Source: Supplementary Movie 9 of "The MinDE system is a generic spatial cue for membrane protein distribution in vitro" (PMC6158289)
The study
The authors put purified E. coli Min proteins on flat, glass-supported lipid bilayers, with no cells present, and test whether and how they affect other membrane-bound molecules. With ATP, MinD and MinE are already known to form travelling waves on such membranes. MinC is known as an inhibitor of FtsZ assembly.

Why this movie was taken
It compares four conditions containing FtsZ-YFP-MTS, a fusion of truncated FtsZ, YFP and a MinD membrane-targeting sequence. Left half, no MinC; right half, 0.05 µM MinC. Top row, high free Mg2+ (about 5 mM); bottom row, low (about 1 mM). Each condition has two panels: mRuby3-MinD (green, 30% of the MinD) and FtsZ-YFP-MTS (yellow). All contain 1 µM MinD, 1 µM MinE, 0.5 µM FtsZ-YFP-MTS, ATP and GTP. Confocal imaging started after 10 min of incubation with ATP and GTP; the printed clock runs from 0 to 239 s over 61 frames (about 4 s apart). Scale bar length is not given in the text available.

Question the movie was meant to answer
How are MinD and FtsZ-YFP-MTS distributed on the membrane over time, and does this depend on MinC or free Mg2+?

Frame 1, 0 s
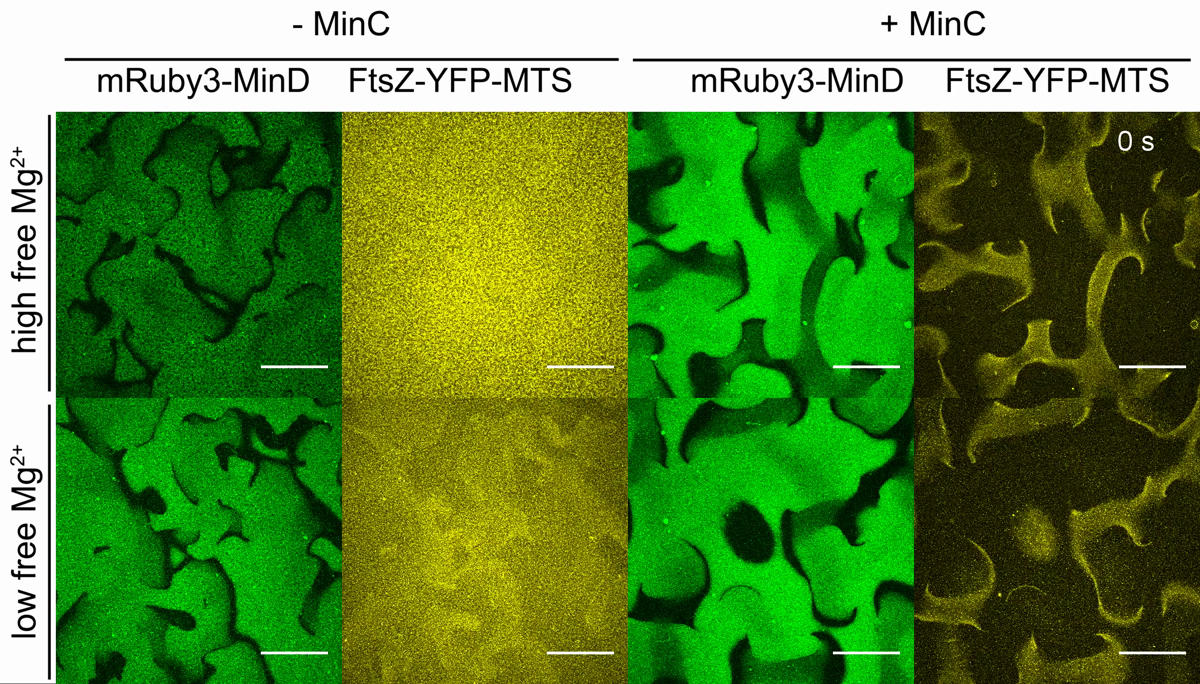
This is a cell-free version of the division-site selector of *E. coli*. ATP-bound MinD dimerises and binds the lipid bilayer through its amphipathic targeting helix. MinE then stimulates ATP hydrolysis and releases MinD, and this cycle is known to produce travelling waves. FtsZ-YFP-MTS carries the same kind of helix, so it binds membrane independently and, with GTP, can form filaments. MinC binds MinD and inhibits FtsZ assembly. The experiment asks whether MinDE waves alone can redistribute FtsZ or need MinC, and whether free Mg2+, which affects FtsZ assembly and GTP hydrolysis, changes the outcome.

After 10 min of incubation, MinD is already patterned in all four conditions, forming broad membrane-bound domains separated by depleted gaps. Without MinC at high Mg2+, FtsZ covers the membrane almost evenly as a fine grainy layer despite those gaps. A higher-magnification movie of the same conditions in this study shows a network of long bundles there, and shorter curved filaments at low Mg2+. At low Mg2+ FtsZ shows faint, patchy modulation, so MinDE may influence it weakly. With MinC at either Mg2+ level, FtsZ is largely confined to MinD-poor zones, often with bright rims, and is scarce where MinD is dense. It is also about threefold dimmer on average than without MinC, and dimmer even in the gaps; if the panels share a display scale, MinC has removed most FtsZ from the membrane. MinC–MinD probably disassembles FtsZ filaments, which then lose their many-helix grip on the bilayer; this chimera lacks the C-terminal peptide that full-length MinC also targets (PMC6803595). Competition for membrane could contribute. One frame cannot show wave motion.

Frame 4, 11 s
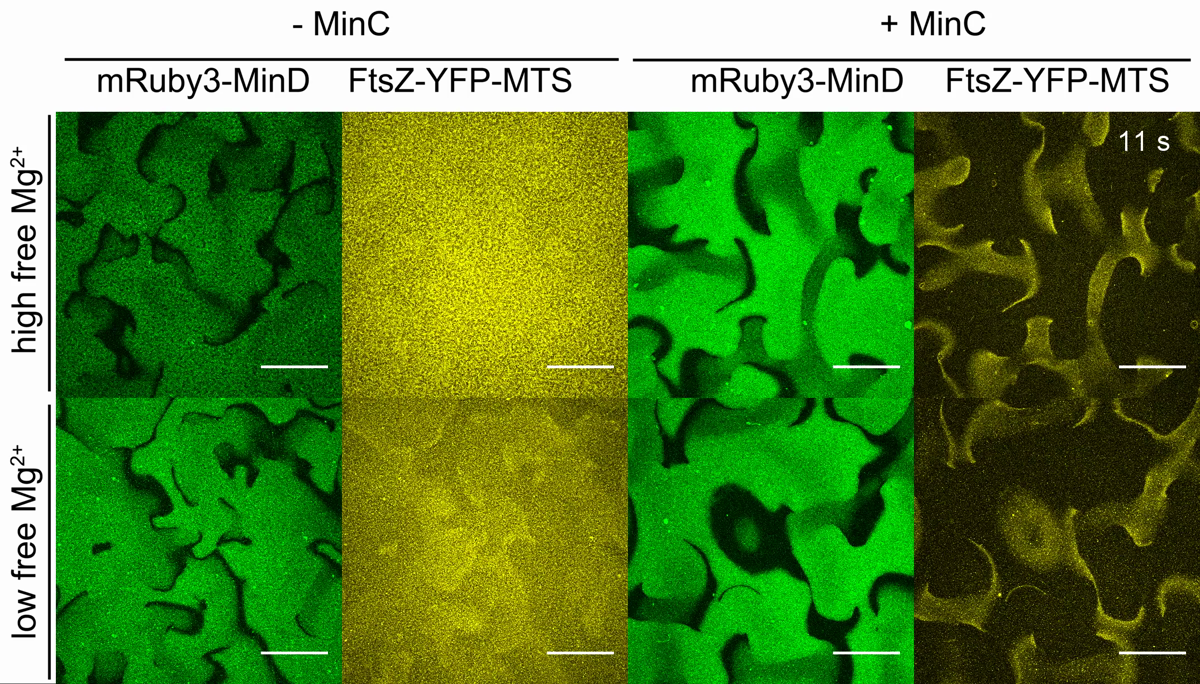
The Min system is now visibly cycling. MinE-stimulated release of MinD advances across the membrane, and MinD rebinds behind it, so the domains are travelling waves. The clearest case is with MinC at low Mg2+: an isolated MinD-free oval widens and joins a neighbouring gap while MinD reappears in its centre, turning it into a ring. MinE probably clears MinD at the outer edge, then leaves the centre, letting ATP-bound MinD nucleate again.

FtsZ responds within seconds there, spreading outward into newly cleared membrane and starting to thin in the centre. This favours continuous exchange of FtsZ, or of its short filaments, over a static pattern. With MinC, FtsZ also stays bright in bands holding intermediate MinD, so it probably tolerates partial MinD coverage or lags behind rebinding.

Without MinC, MinD gaps move too. At low Mg2+, FtsZ's faint modulation moves with them, brightest in and just behind the gaps. At high Mg2+, FtsZ looks even by eye, and any response to the gaps is at most a few per cent.

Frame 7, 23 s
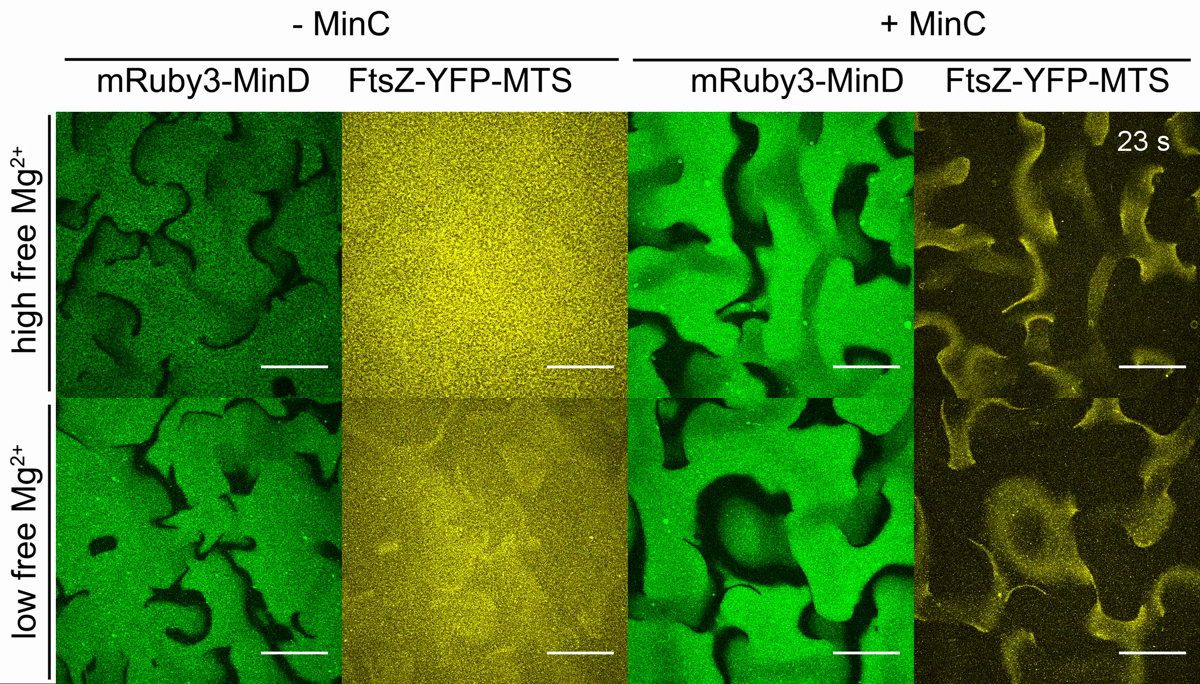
With MinC, FtsZ follows the Min cycle with a delay. At low Mg2+, MinE-driven release keeps pushing the ring outward into dense MinD, while MinD rebinds gradually from its centre and toward the neighbouring domain, leaving a crescent-shaped gap. FtsZ spreads into the newly cleared rim and thins at the centre. At high Mg2+, FtsZ weakens in a narrowing band of intermediate MinD and in the broad zone behind an advancing gap. These losses favour lag over stable tolerance of MinD: FtsZ probably leaves only as enough MinC–MinD accumulates, though crowding by MinD could do the same.

Without MinC, MinD gaps keep reshaping. At low Mg2+, a small, widening MinD hole coincides with a clearly brighter FtsZ patch, which suggests that MinDE alone can displace some FtsZ, perhaps by competing for membrane. At high Mg2+, FtsZ still looks even, but averaged over all moving fronts it rises by about 6% from just before MinD release to 12 s after it. MinDE therefore nudges FtsZ there too, only more weakly.

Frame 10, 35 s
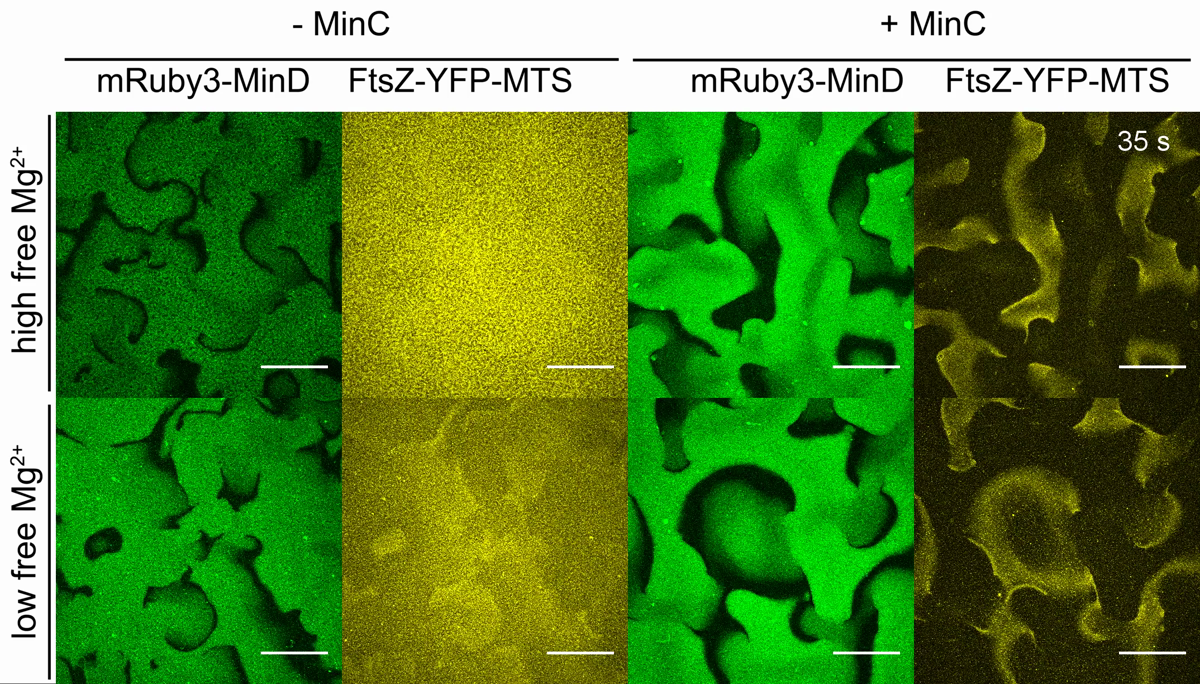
The Min cycle is repeating its basic step: MinE-driven release opens a hole in the MinD layer, the hole widens, and MinD rebinds in its middle. Small holes become rings this way without MinC at both Mg2+ levels and with MinC at high Mg2+, so the step does not need MinC.

FtsZ's response does depend on condition. With MinC at high Mg2+, FtsZ fills the newly opened pocket within seconds, while the narrow band it occupied fades as MinD fills in. At low Mg2+, the large FtsZ ring keeps widening around an emptier centre, where MinD has thickened. This strengthens the case for lagged loss as MinC–MinD accumulates.

Without MinC at low Mg2+, a rounded FtsZ patch sharpens inside an expanding MinD crescent, including where MinD is returning. This supports weak displacement by MinDE alone, with delayed reversal; competition for membrane is a plausible cause. At high Mg2+, FtsZ looks even and gains only a few per cent inside the new MinD ring, probably because it is locked into a bundled network whose filaments exchange slowly.

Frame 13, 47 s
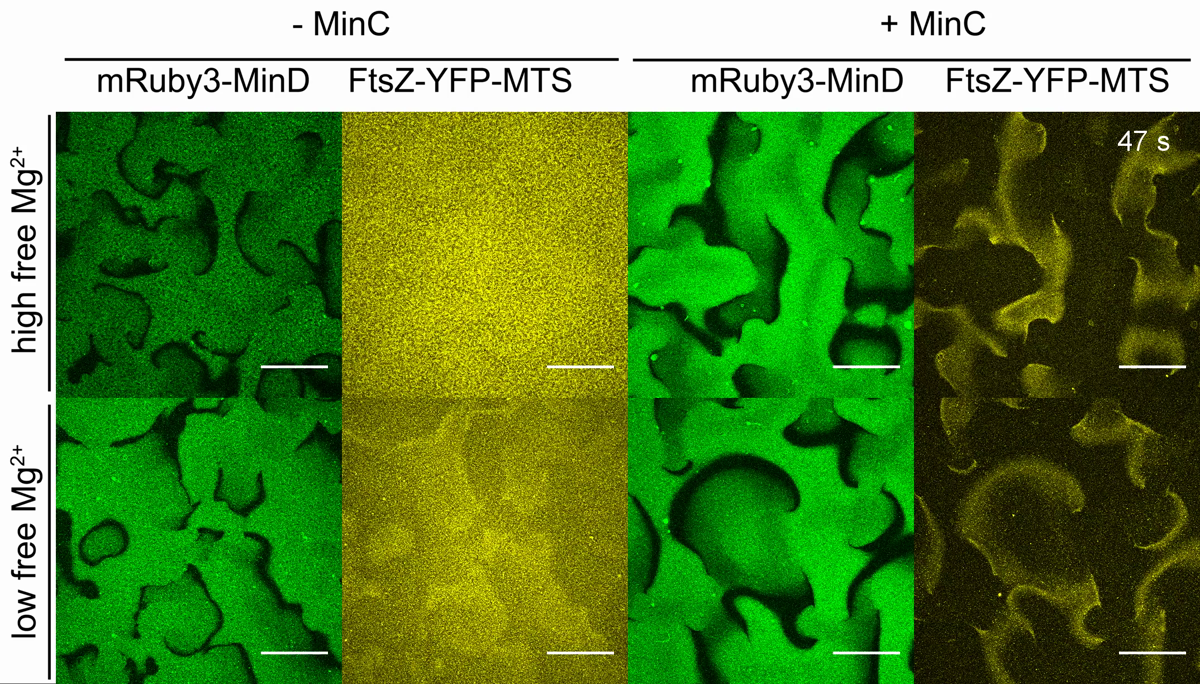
The Min waves now move as open fronts: where MinD rebinding reaches dense neighbouring MinD, a ring loses part of its gap and becomes an arc. With MinC at low Mg2+, the large ring opens this way on one side, while MinE-driven release keeps pushing its remaining edge outward. FtsZ changes from a ring to a hooked arc, fading where MinD has closed in. Nearby, MinD refills a smaller pocket and FtsZ shrinks to a thin crescent along the last gap, so its removal trails rebinding by only seconds.

With MinC at high Mg2+, two gaps converge and narrow the MinD bridge between them. FtsZ occupies both gaps but remains scarce on the bridge.

Without MinC at low Mg2+, MinD visibly rebinds inside the small hole, yet the faint FtsZ patch persists and broadens with the front. FtsZ loss there is evidently slower or weaker, suggesting that MinC mainly strengthens or speeds removal by MinD. At high Mg2+, FtsZ looks even, its response to the gaps still only a few per cent.

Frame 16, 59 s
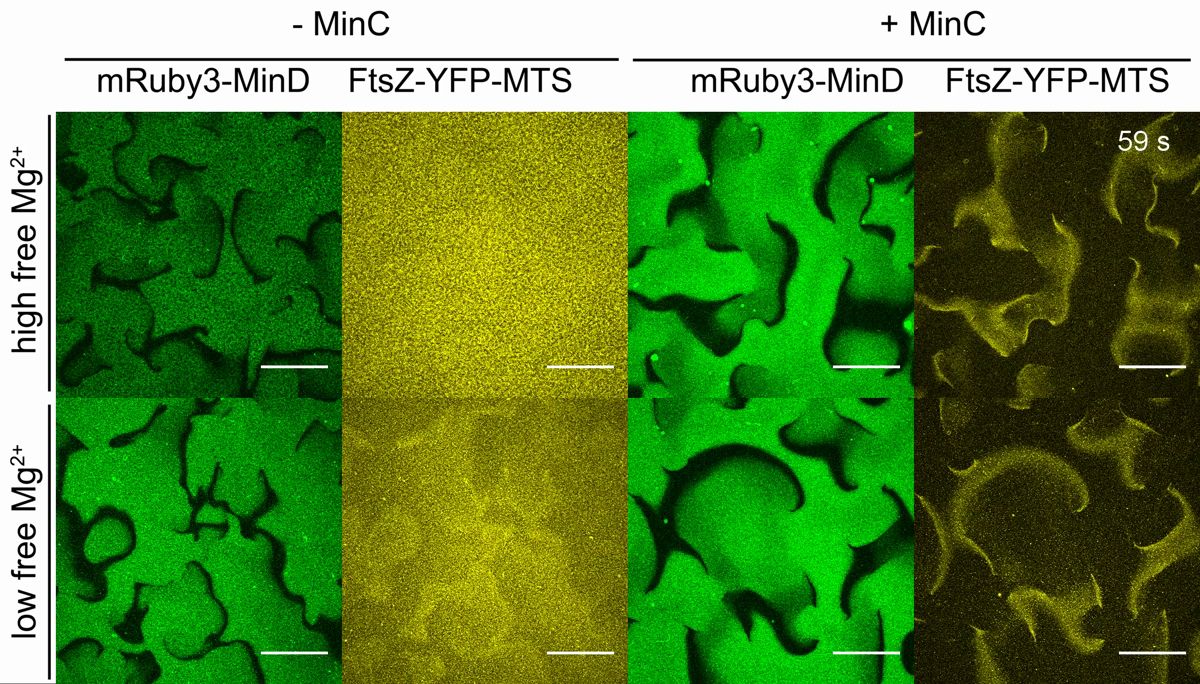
Min waves are now running into each other, and the gaps merge rather than pass through. With MinC at high Mg2+, the MinD bridge between two converging gaps shrinks to an islet and disappears as MinE-driven release consumes it from both sides. FtsZ then spreads across the cleared strip within seconds, so its earlier absence there was reversible, and free FtsZ or short filaments are probably ready to rebind.

With MinC at low Mg2+, the large arc reaches a neighbouring front and removes the MinD between them. The two FtsZ arcs meet there, with sharp edges against dense MinD, while FtsZ stays sparse where MinD has refilled behind. The fronts probably cannot cross because each meets membrane the other has just cleared, which has little MinD left to release.

Without MinC, MinD fronts also converge. At low Mg2+, the FtsZ modulation shifts with them but remains shallow. At high Mg2+, two MinD gaps draw close, and FtsZ dips by a few per cent along the dense strip between them, too little to see by eye. Collisions therefore do not need MinC, but strong FtsZ redistribution does here.

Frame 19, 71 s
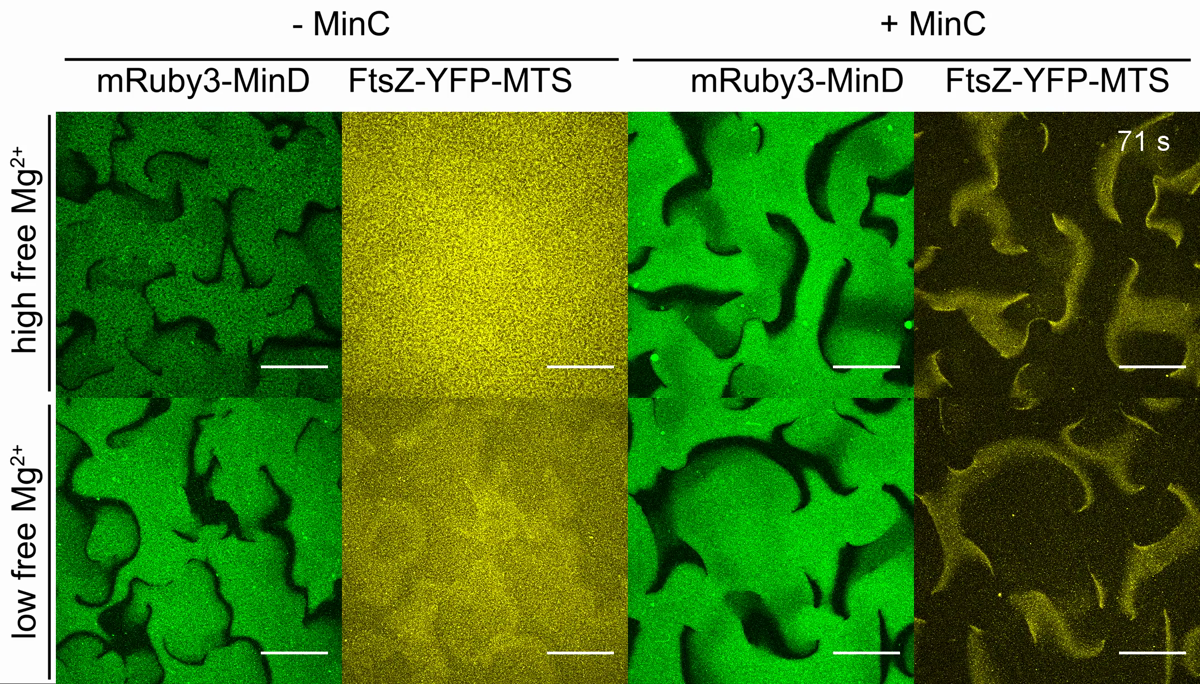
The merged gaps are now being refilled, completing a release-and-rebinding cycle. With MinC at high Mg2+, MinD returns across the broad strip cleared after the earlier merger, leaving an arc-shaped gap. FtsZ there dims but still spans the partly refilled strip. Beside it, MinD thickens behind the S-shaped front, and the broad FtsZ zone shrinks to a band along the gap, sharp toward dense MinD and graded behind. This asymmetry fits rapid FtsZ binding to cleared membrane, then progressive loss as MinC–MinD probably accumulates.

With MinC at low Mg2+, the large arc meets a second front on its other side. The MinD strip between them vanishes, and FtsZ bridges the newly joined gaps.

Without MinC at high Mg2+, two facing fronts fuse into a single thin gap with splayed ends. The shallow FtsZ dip along the strip between them fills in once its MinD is gone, a change of only a few per cent. At low Mg2+, MinD bridges collapse into a larger hole and an older ring opens, but FtsZ changes only faintly. Large cleared areas alone are therefore not enough for strong FtsZ redistribution here; MinC makes the difference.

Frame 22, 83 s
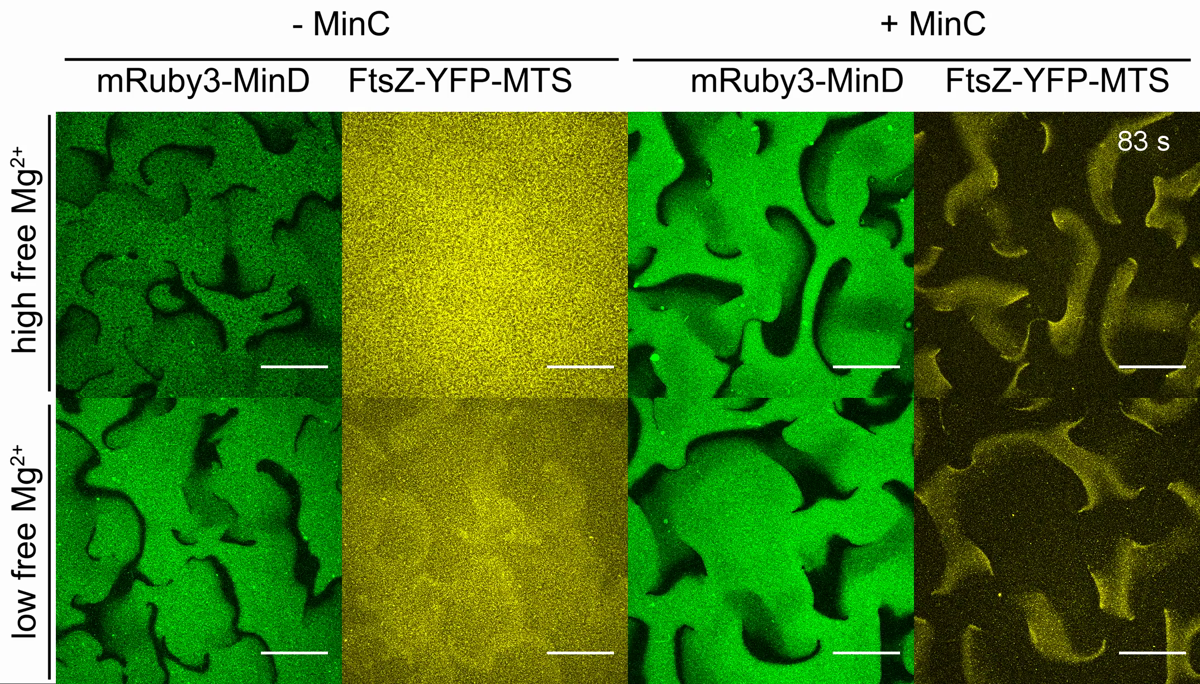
Collision sites are now being erased by MinD rebinding. Without MinC at low Mg2+, the large merged hole fills with faint, then denser MinD across its interior, which suggests recruitment from solution more than inward creep from the edges. At high Mg2+, MinD likewise refills the fused thin gap, leaving separate splayed remnants that keep moving. FtsZ there looks even, dipping by only a few per cent over a MinD domain that the gaps are starting to enclose. At low Mg2+, a faint FtsZ patch remains over the refilling hole, consistent with weak, delayed displacement.

With MinC at high Mg2+, two facing fronts squeeze MinD into a slender bridge that has not yet broken. The S-shaped gap swells at its lower end, and FtsZ extends into it but stays scarce on the bridge, while thinning further where MinD refills behind the other front.

With MinC at low Mg2+, two gaps merge into a wider pocket that FtsZ occupies. In the earlier merger zone, FtsZ still spans returning, low-density MinD, again showing that removal lags rebinding.

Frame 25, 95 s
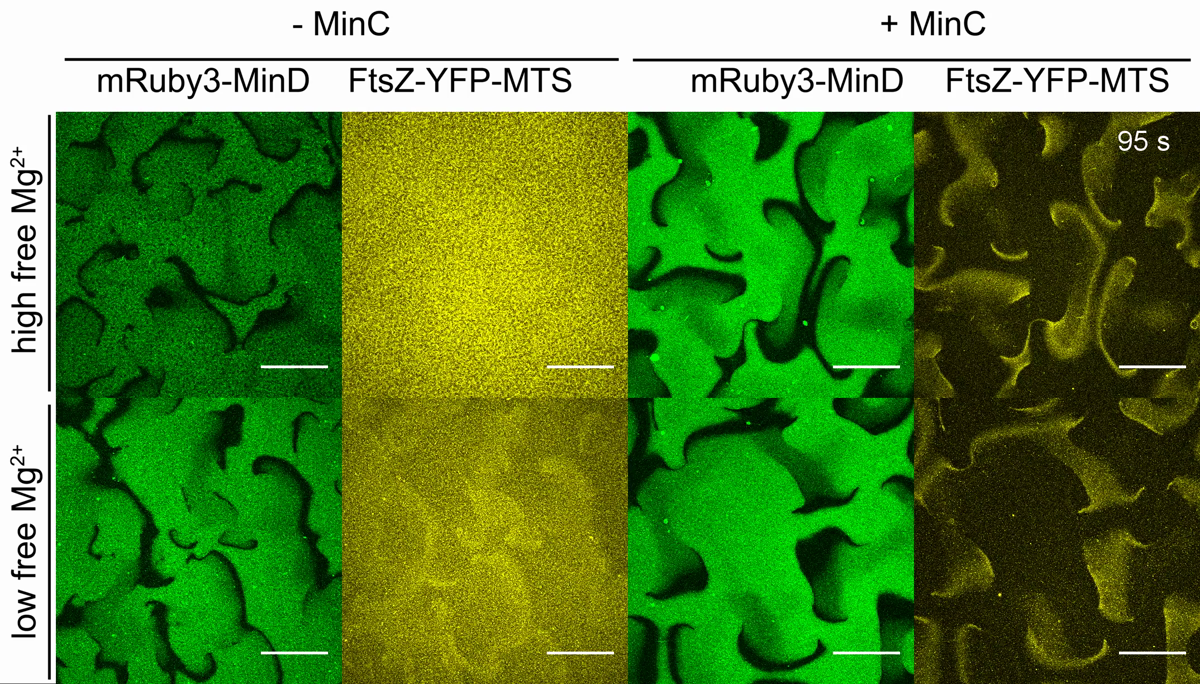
With MinC at high Mg2+, two Min waves finish annihilating the MinD between them. MinE-driven release from both sides thins the slender bridge until it gives way along its lower part, leaving a tapering wedge of MinD above. The two FtsZ bands approach each other but a narrow dark seam still separates them, so FtsZ recruitment also trails MinD release slightly, probably because FtsZ or short filaments must bind anew. Behind the S-shaped front, MinD refills the inner side while FtsZ still covers it, brightest near the advancing edge.

With MinC at low Mg2+, the long upper gap joins a small neighbouring one, and a nearby pocket opens further and fills with FtsZ. MinD thickens across the diagonal gap, where FtsZ persists during early rebinding.

Without MinC at low Mg2+, a faint hooked FtsZ patch sharpens behind a moving MinD front, strengthening the case for weak displacement by MinDE alone. At high Mg2+, MinD gaps reconnect around a trapped, V-shaped MinD domain, and FtsZ is lower by a few per cent over it, the same displacement in a much fainter form.

